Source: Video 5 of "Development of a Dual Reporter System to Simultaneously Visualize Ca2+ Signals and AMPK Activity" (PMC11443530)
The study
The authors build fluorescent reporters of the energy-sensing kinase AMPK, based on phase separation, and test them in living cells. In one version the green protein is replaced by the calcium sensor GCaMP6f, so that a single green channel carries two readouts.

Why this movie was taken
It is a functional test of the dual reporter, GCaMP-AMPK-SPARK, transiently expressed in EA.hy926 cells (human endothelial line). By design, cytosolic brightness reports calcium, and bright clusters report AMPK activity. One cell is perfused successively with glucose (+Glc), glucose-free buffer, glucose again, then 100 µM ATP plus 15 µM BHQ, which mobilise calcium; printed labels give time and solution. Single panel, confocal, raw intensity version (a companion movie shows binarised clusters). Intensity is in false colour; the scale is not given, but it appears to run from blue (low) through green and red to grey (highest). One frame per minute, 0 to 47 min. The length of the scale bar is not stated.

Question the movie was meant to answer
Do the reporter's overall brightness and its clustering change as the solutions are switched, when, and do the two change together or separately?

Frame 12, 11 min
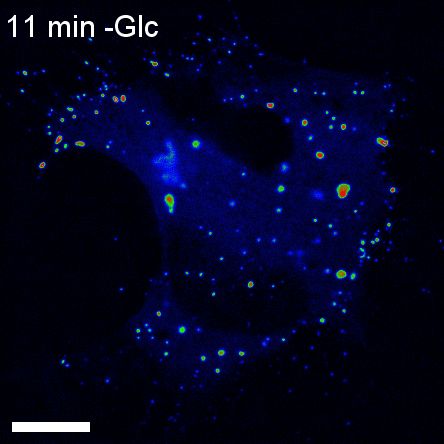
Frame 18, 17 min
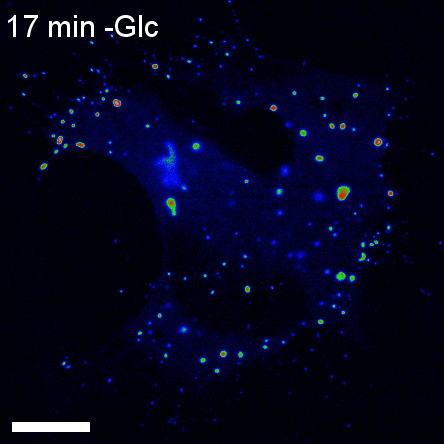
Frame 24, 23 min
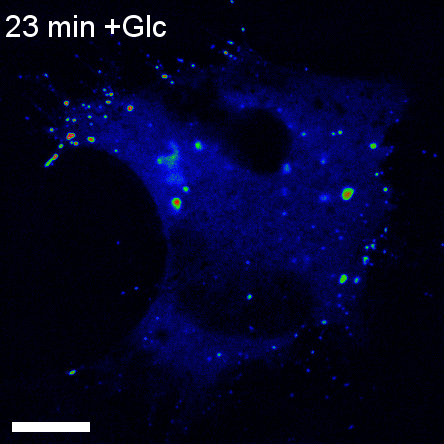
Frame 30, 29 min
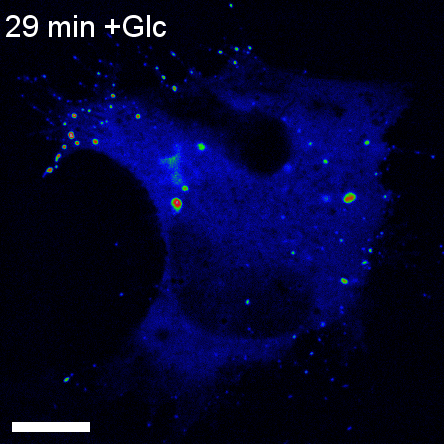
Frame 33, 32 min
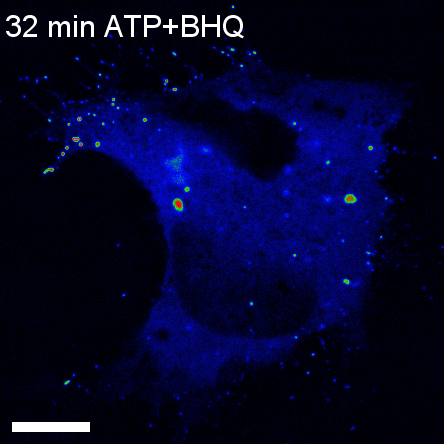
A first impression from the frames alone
The same site forms an early, bright droplet in both responses, and both times it blurs away while its neighbours persist. Seen: in starvation a large bright droplet is present here by 8 min. It becomes fainter and more diffuse from about 13 to 17 min, although AMPK stress continues and neighbouring droplets stay sharp. A faint spot remains in glucose. After ATP plus BHQ a bright droplet is back by 33 min at the same place relative to the cell, allowing for slow inward drift. It again softens into a diffuse patch from about 42 to 47 min. Inference: a lasting seed or organelle contact may nucleate reporter early and then lose it to neighbours by ripening or local phosphatase activity. A repeated vertical movement out of focus is the main alternative.

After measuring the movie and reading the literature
One droplet fades twice, probably leaving focus
In one cell, a single reporter droplet beside the nucleus brightens and then dims in both treatments; because it flickers back several times and dims with little change in apparent size, drifting out of the single imaging plane is likelier than a special site that forms and then loses its droplet, but no depth images exist to prove it.

The test that would decide this, imaging the droplet in depth, cannot be run: the movie is a single plane. What follows concerns one droplet site in one cell.

Seen. A droplet just below and left of the nucleus brightens and then dims in 2 of 2 stimulations. On an ordinal scale its flux goes from 114-117 (frames 9-10) to 57 (frame 17), and from 171 (frame 38) to 87-88 (frames 46-47). Most droplets hold steady, but 12 others of 104 and 17 others of 192 also lose over a quarter of their core brightness. The fading is not smooth: it reverses at frames 14, 18, 20 and 48. At frame 20 glucose is back and 6 of 6 tracked neighbours are shrinking.

The return to the same place is plausible, not proven. The shift fits the group's within about 4 px, but a bright droplet lies within 5 px of a random nearby point 8% of the time, and any droplet 30%. A spot was present before starvation clustering; in glucose it is at the detection limit until frames 32-33, when a faint spot is clear. New droplets do not favour old sites: 7 of 7 comparisons, in this cell and HeLa cells of Video 6, are at chance, while droplets linked to a remnant reappear more often. If the site is real, incomplete dissolution is enough; an organelle seed is untested.

Inferred. I favour local vertical movement (about 65%). Apparent size stays at 0.93-0.99 as brightness falls; only 1 of 20 large droplets that truly dissolved in glucose looked like this. In the second episode the edge is softer than in most big droplets. Several results go against it: no whole-field focus shift, no correlation with other droplets, little excess jitter in the second episode, an ordinary edge in the first episode, and a soft edge in the second before dimming began. True loss remains possible (about 25%). Ripening is disfavoured because the droplet is among the largest and the growing neighbours are not the nearest. Phosphatase activity is untested.

The paper plots only whole-cell count and intensity (Fig. 3B) and attributes the overall intensity drop to fluorophore out of the focal plane. Fig. S9 shows other cells. The nearest idea in a paper I opened is centrosomal nucleation of a condensate (PMC9457612). Nothing new is established; interest is low.

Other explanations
(a) True loss of material under continuing stress (ripening, local phosphatase, spreading): about 25%. For: flux halves in 2 of 2 episodes while A, B and C grow. Against: T was among the largest (rank 7 of 104, 13 of 192), so ordinary ripening should feed it; growth does not follow distance (D, about 29 px, flat; C, about 65 px, grows); the reversals. Phosphatase activity is untested.
(b) Bleaching, display scaling, calcium change or other: about 10%. Against: most droplets in the same frames hold steady.
Separate question, what returns in episode two: (c) regrowth from a remnant, about 55%. For: pre-starvation spot, faint spot at frames 32-33; remnant-linked droplets reappear at 0.32-0.55 across 7 comparisons, although the offset was fitted on them. This is incomplete dissolution; organelle contact is untested. (d) Two unrelated droplets, about 45%. For: 8-30% chance overlap, weak trace at frames 24-31.

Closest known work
PMC11443530 (source, opened): same cell; reports reversible clusters, persistent larger droplets in HEK293, and an out-of-focal-plane remark. Not covered: this one droplet's double fade.
PMC9457612 (opened at passages): destruction-complex condensates nucleated by the centrosome; same idea of a fixed nucleation site, different protein; no repeated fading in the passages read.
PMC12632607 (opened at passages): PINK1-SPARK, same reporter design, puncta tracked and end-point stacks projected; no site reuse in the passages read.
PMC11920827 (search result only): yeast proteasome condensates contact and release the nuclear periphery on glucose return; not opened.
What is left as new: nothing established beyond one unexplained droplet trace.

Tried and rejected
First colour inversion wrong at mixed pixels, replaced. Whole-field focus jitter not supported. Vacuole contrast not usable after frame 40, where its position was held fixed. First site-reuse test mixed remnants with new droplets: it exceeded its null 95% in 2 of 3 comparisons here and 5 of 6 in Video 6; separating them removes the excess for new droplets (7 of 7 at chance, p 0.15-0.57). Its non-remnant figures in a check had no matching null and are superseded. First dissolution control mixed sizes and was weak; size-matched version run. Dip-and-recover count in Video 3 contaminated by track swaps.

